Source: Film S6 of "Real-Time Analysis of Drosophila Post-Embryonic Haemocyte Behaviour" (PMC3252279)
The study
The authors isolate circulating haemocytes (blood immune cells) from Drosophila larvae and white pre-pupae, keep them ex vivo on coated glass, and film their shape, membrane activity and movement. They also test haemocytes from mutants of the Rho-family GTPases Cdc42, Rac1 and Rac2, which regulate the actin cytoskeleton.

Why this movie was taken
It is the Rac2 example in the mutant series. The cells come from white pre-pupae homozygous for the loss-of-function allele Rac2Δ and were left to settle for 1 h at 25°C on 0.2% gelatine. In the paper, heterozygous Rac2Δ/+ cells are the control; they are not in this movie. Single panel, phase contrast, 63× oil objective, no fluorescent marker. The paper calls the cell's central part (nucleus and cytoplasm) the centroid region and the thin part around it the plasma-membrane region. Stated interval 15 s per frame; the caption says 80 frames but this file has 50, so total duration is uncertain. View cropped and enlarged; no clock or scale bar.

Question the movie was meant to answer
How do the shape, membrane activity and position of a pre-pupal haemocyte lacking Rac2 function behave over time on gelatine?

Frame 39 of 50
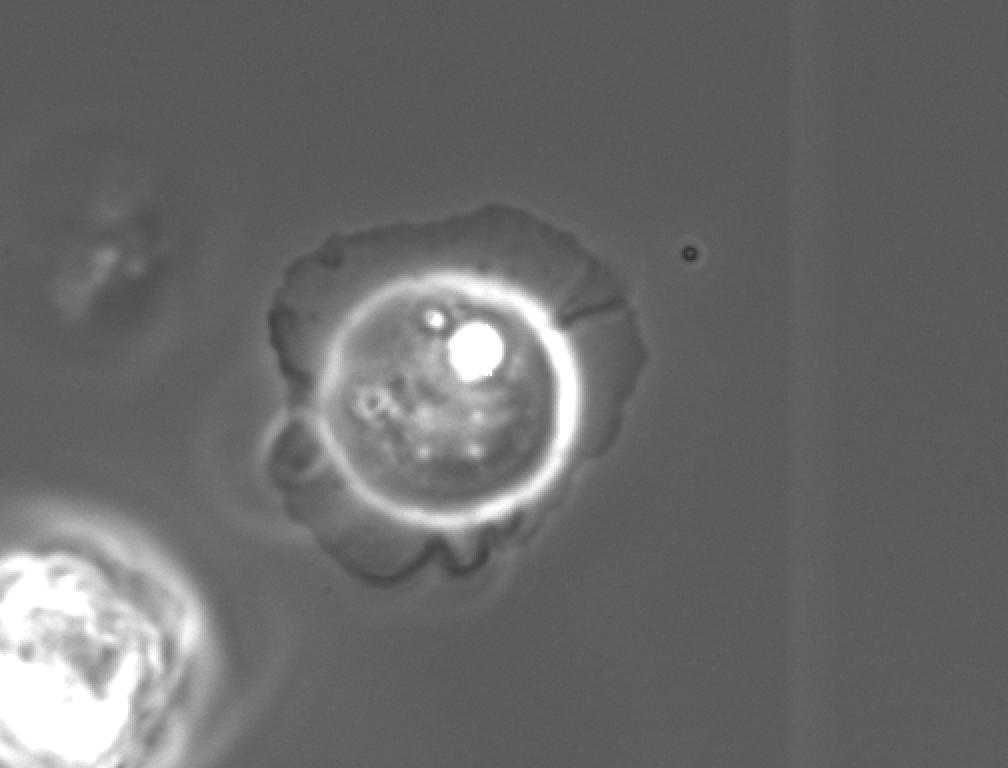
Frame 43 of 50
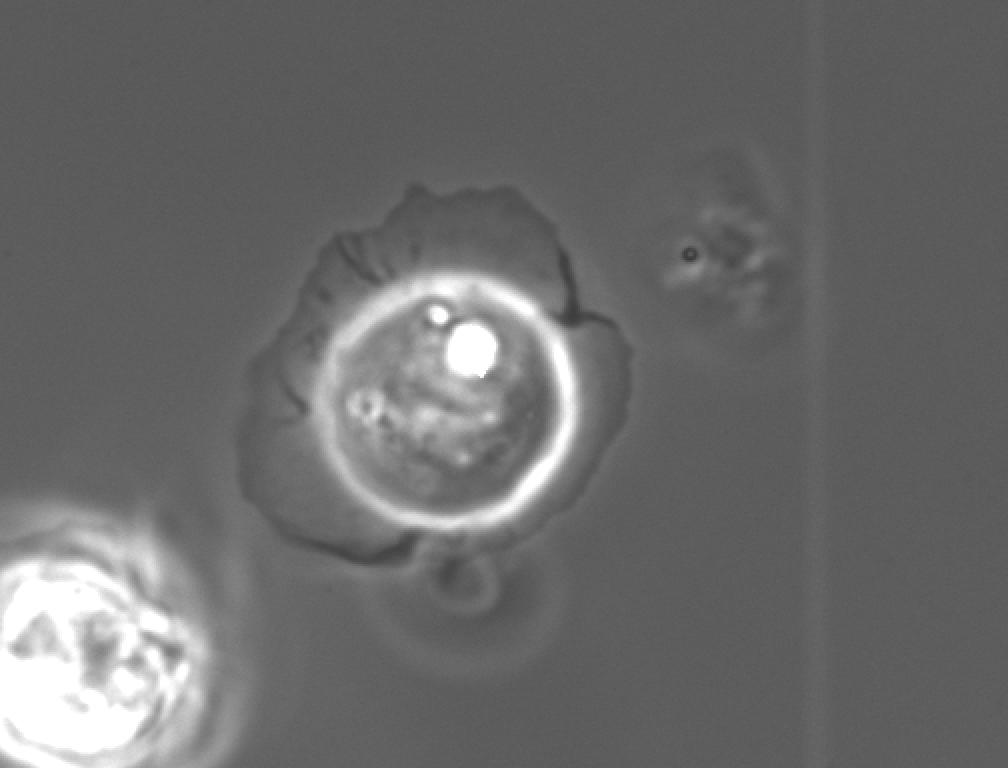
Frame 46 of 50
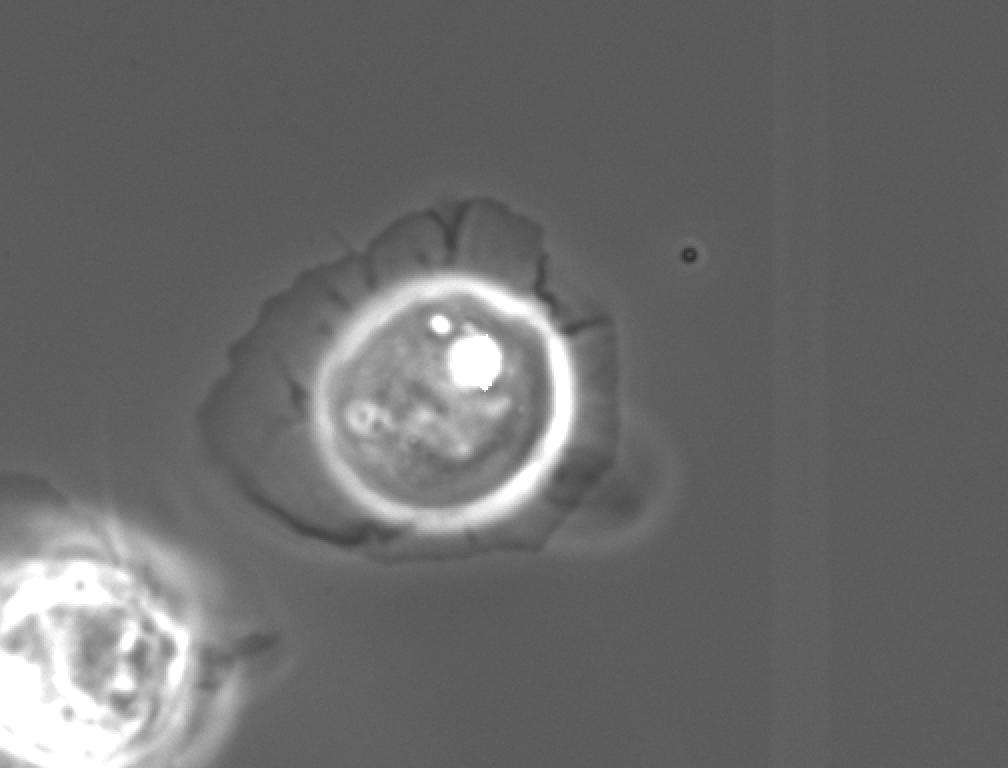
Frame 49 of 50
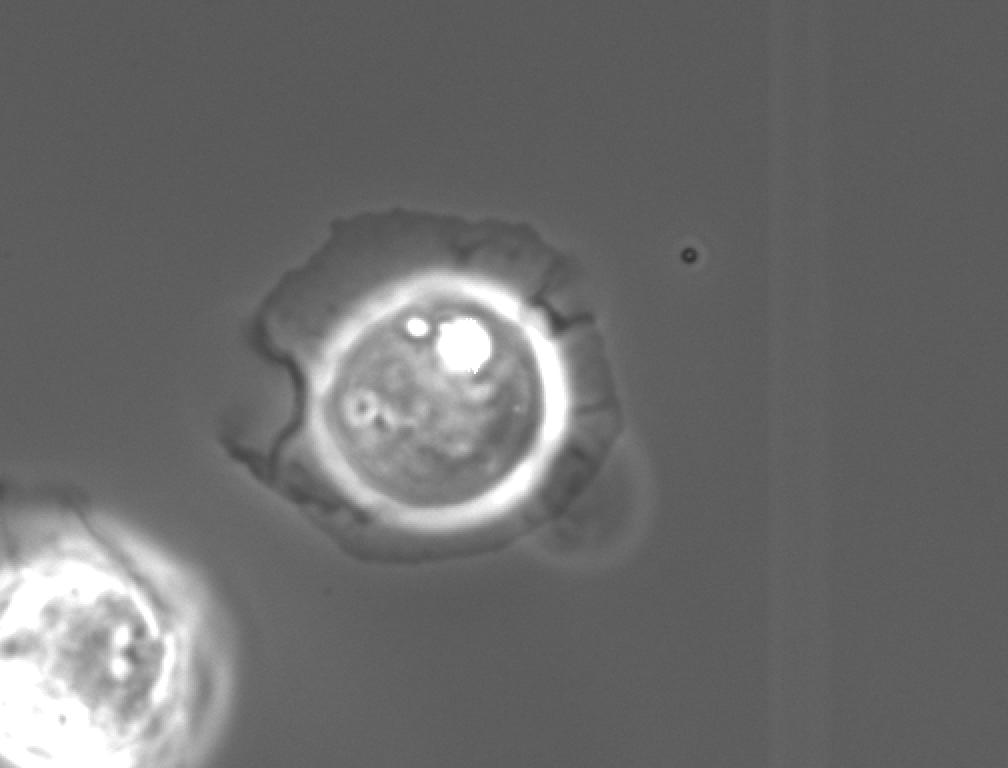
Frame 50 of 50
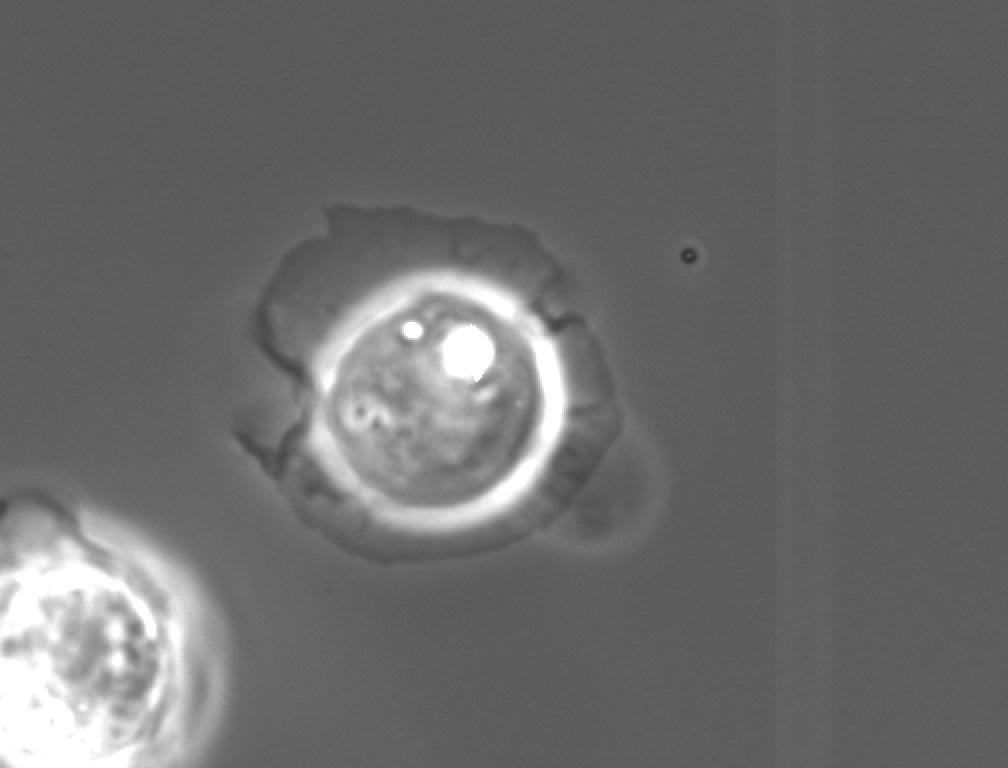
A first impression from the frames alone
Facing sheets approach and fail together, as in contact inhibition. The frames show the central lobe and the neighbour's faint, spiked sheet growing toward each other in 43-46, with very faint streaks between them. The lobe then fades in 47-48 and collapses by 49, while the neighbour loses its spike and sheet in 47-49. The notes treat these as two separate failures. Embryonic Drosophila haemocytes are known to show contact inhibition, in which lamellae touch, build shared tension and then collapse together. Inference: the broadest lobe was lost because it met a barely visible neighbouring lamella, and this response may not need Rac2. Weaker earlier parallels are the facing retractions in 1-4 and the neighbour's very faint sheet that fails in 12-14. No clear contact is resolved, and the streaks could be halos of the floating body.

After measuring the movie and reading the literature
Lobe lost near a neighbour, contact not shown
In one pair of blood cells lacking Rac2, a lobe and a neighbour's faint spike vanish at about the same time, but contact is not resolved and the same cell loses lobes as strongly where no neighbour is in view.

The decisive tests cannot be run: no marker resolves contact, and no heterozygous control film exists. There is one candidate event, in one pair of Rac2-mutant haemocytes.

The pictures hold up in part. The neighbour really sends faint streaks into the gap in frames 45-48. One tapered spike is clear in 47, leans to the lobe's lower corner in 48, and is gone in 49. Floating debris is by then on the far side. The lobe fails over 47-49, leaving a dark fold. Contact itself is not resolved: hand-placed gaps are about 46 px, then 19 px, with the two looking abutted in 48.

Contact inhibition is therefore possible but not supported as the cause. The lobe was already shifting. Its crest moves from 112° at frame 40 to 172° at 47, and its lower flank recedes from 41-42, before the spike is near, although debris crosses that flank in 39-43. Nor is the facing side special. Edge losses above 5 px per frame make up 57 of 392 facing measurements and 220 of 1372 elsewhere; the biggest, 47 px in one frame, is at the upper right where no neighbour is in view, and looks similar. Changes in the two cells were no more linked than in time-shifted data, a weak test. In frames 12-13 the neighbour's sheet came within about 29 px and failed while the facing edge stayed steady, but it did not touch.

Some measurements go the other way. The edge straight toward the neighbour barely moves until 46, then loses about 25 px by 49, just as the spike approaches. A loss this big is seen in only 53 of 1656 overlapping windows. Lateral travel is weak over the film as a whole, and clear only around this one lobe.

Other films give context: in 2 of 2 visible meetings scored (wild type in S1, Rac1J11 in S5), sheets fold and the gap reopens. In S5 a fold appears before the sheets meet, so neither the order nor the cause is settled.

The source paper reports membranes that continually change orientation in non-motile cells, but analyses no encounters. Paired retraction after resolved overlap is known in embryonic haemocytes (PMC4398973).

Verdict: a real spike near a real lobe loss; ordinary turnover about 65%, contact-triggered collapse about 22%. Rac2 independence is untested.

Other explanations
1. Contact-triggered collapse, as in contact inhibition (about 22%; 1 candidate event). For: a real spike abuts the lobe corner in f48 and both are gone in f49; the main facing loss is at f46-49; meetings in S1 and S5 are followed by folding and separation. Against: no overlap resolved; the lower flank recedes and a fold appears earlier; synchrony not above shifted data. In S5 too, a dark fold appears at f27-28 before the lamellae clearly meet at about f29-30, so folding before contact does not by itself exclude contact, and meetings in S5 do not prove that contact caused the folds.
2. Disturbance by floating debris or focus change (about 11%). For: debris crosses the lower-left sheet in f39-43, where the 120-130° peaks fall, so those peaks are less secure; the rim softens in f46-48. Against: debris is on the far side by f46-48 and the rest of the outline remains sharp.
3. Streaks only halo or compression (about 2%). Against: a tapered feature that moves over f46-48 and is absent in f49-50.

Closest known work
Nearest: PMC4398973 (opened). Colliding embryonic haemocytes overlap lamellae, couple actin networks, build tension, then retract simultaneously at 2-3 times the free-cell speed; the response was not seen when a cell hit the lamella of a static cell. Same: haemocytes and paired lamella loss. Differs: in vivo, migrating, overlap resolved; passages read give no Rac2 test. Left as new: only whether Rac2Δ pre-pupal cells ex vivo keep this response, which this movie cannot establish.
PMC3252279 (source, opened): continual membrane reorientation in non-motile cells, the preferred explanation. 
PMC3863427 (opened): ex vivo pre-pupal haemocyte motility under ecdysone; contact repulsion appears only in the reference list in passages found. 
PMC4761371, PMC4509518 (not opened): reviews of contact inhibition. PMC3817791 (not opened): Rac-deficient fibroblasts lack lamellipodia.

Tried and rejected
The threshold outline tracer lost many angles; a circular minimal-path tracer replaced it and recovers the clearly visible upper-right collapse. Automatic tracing of the neighbour's edge failed on halos and was dropped; gaps use hand-placed points. The synchrony null is weak: few events, crude proxy. I withdrew two statements of my first draft: that the neighbour-facing edge was clearly shrinking from f44 (4 px, near noise), and that f12-13 was a nearer approach than f48 (29 px against 19 px). The claim of a general travelling wave was narrowed to one lobe after the lag test. Searches found no direct test of Rac2 in haemocyte contact repulsion.

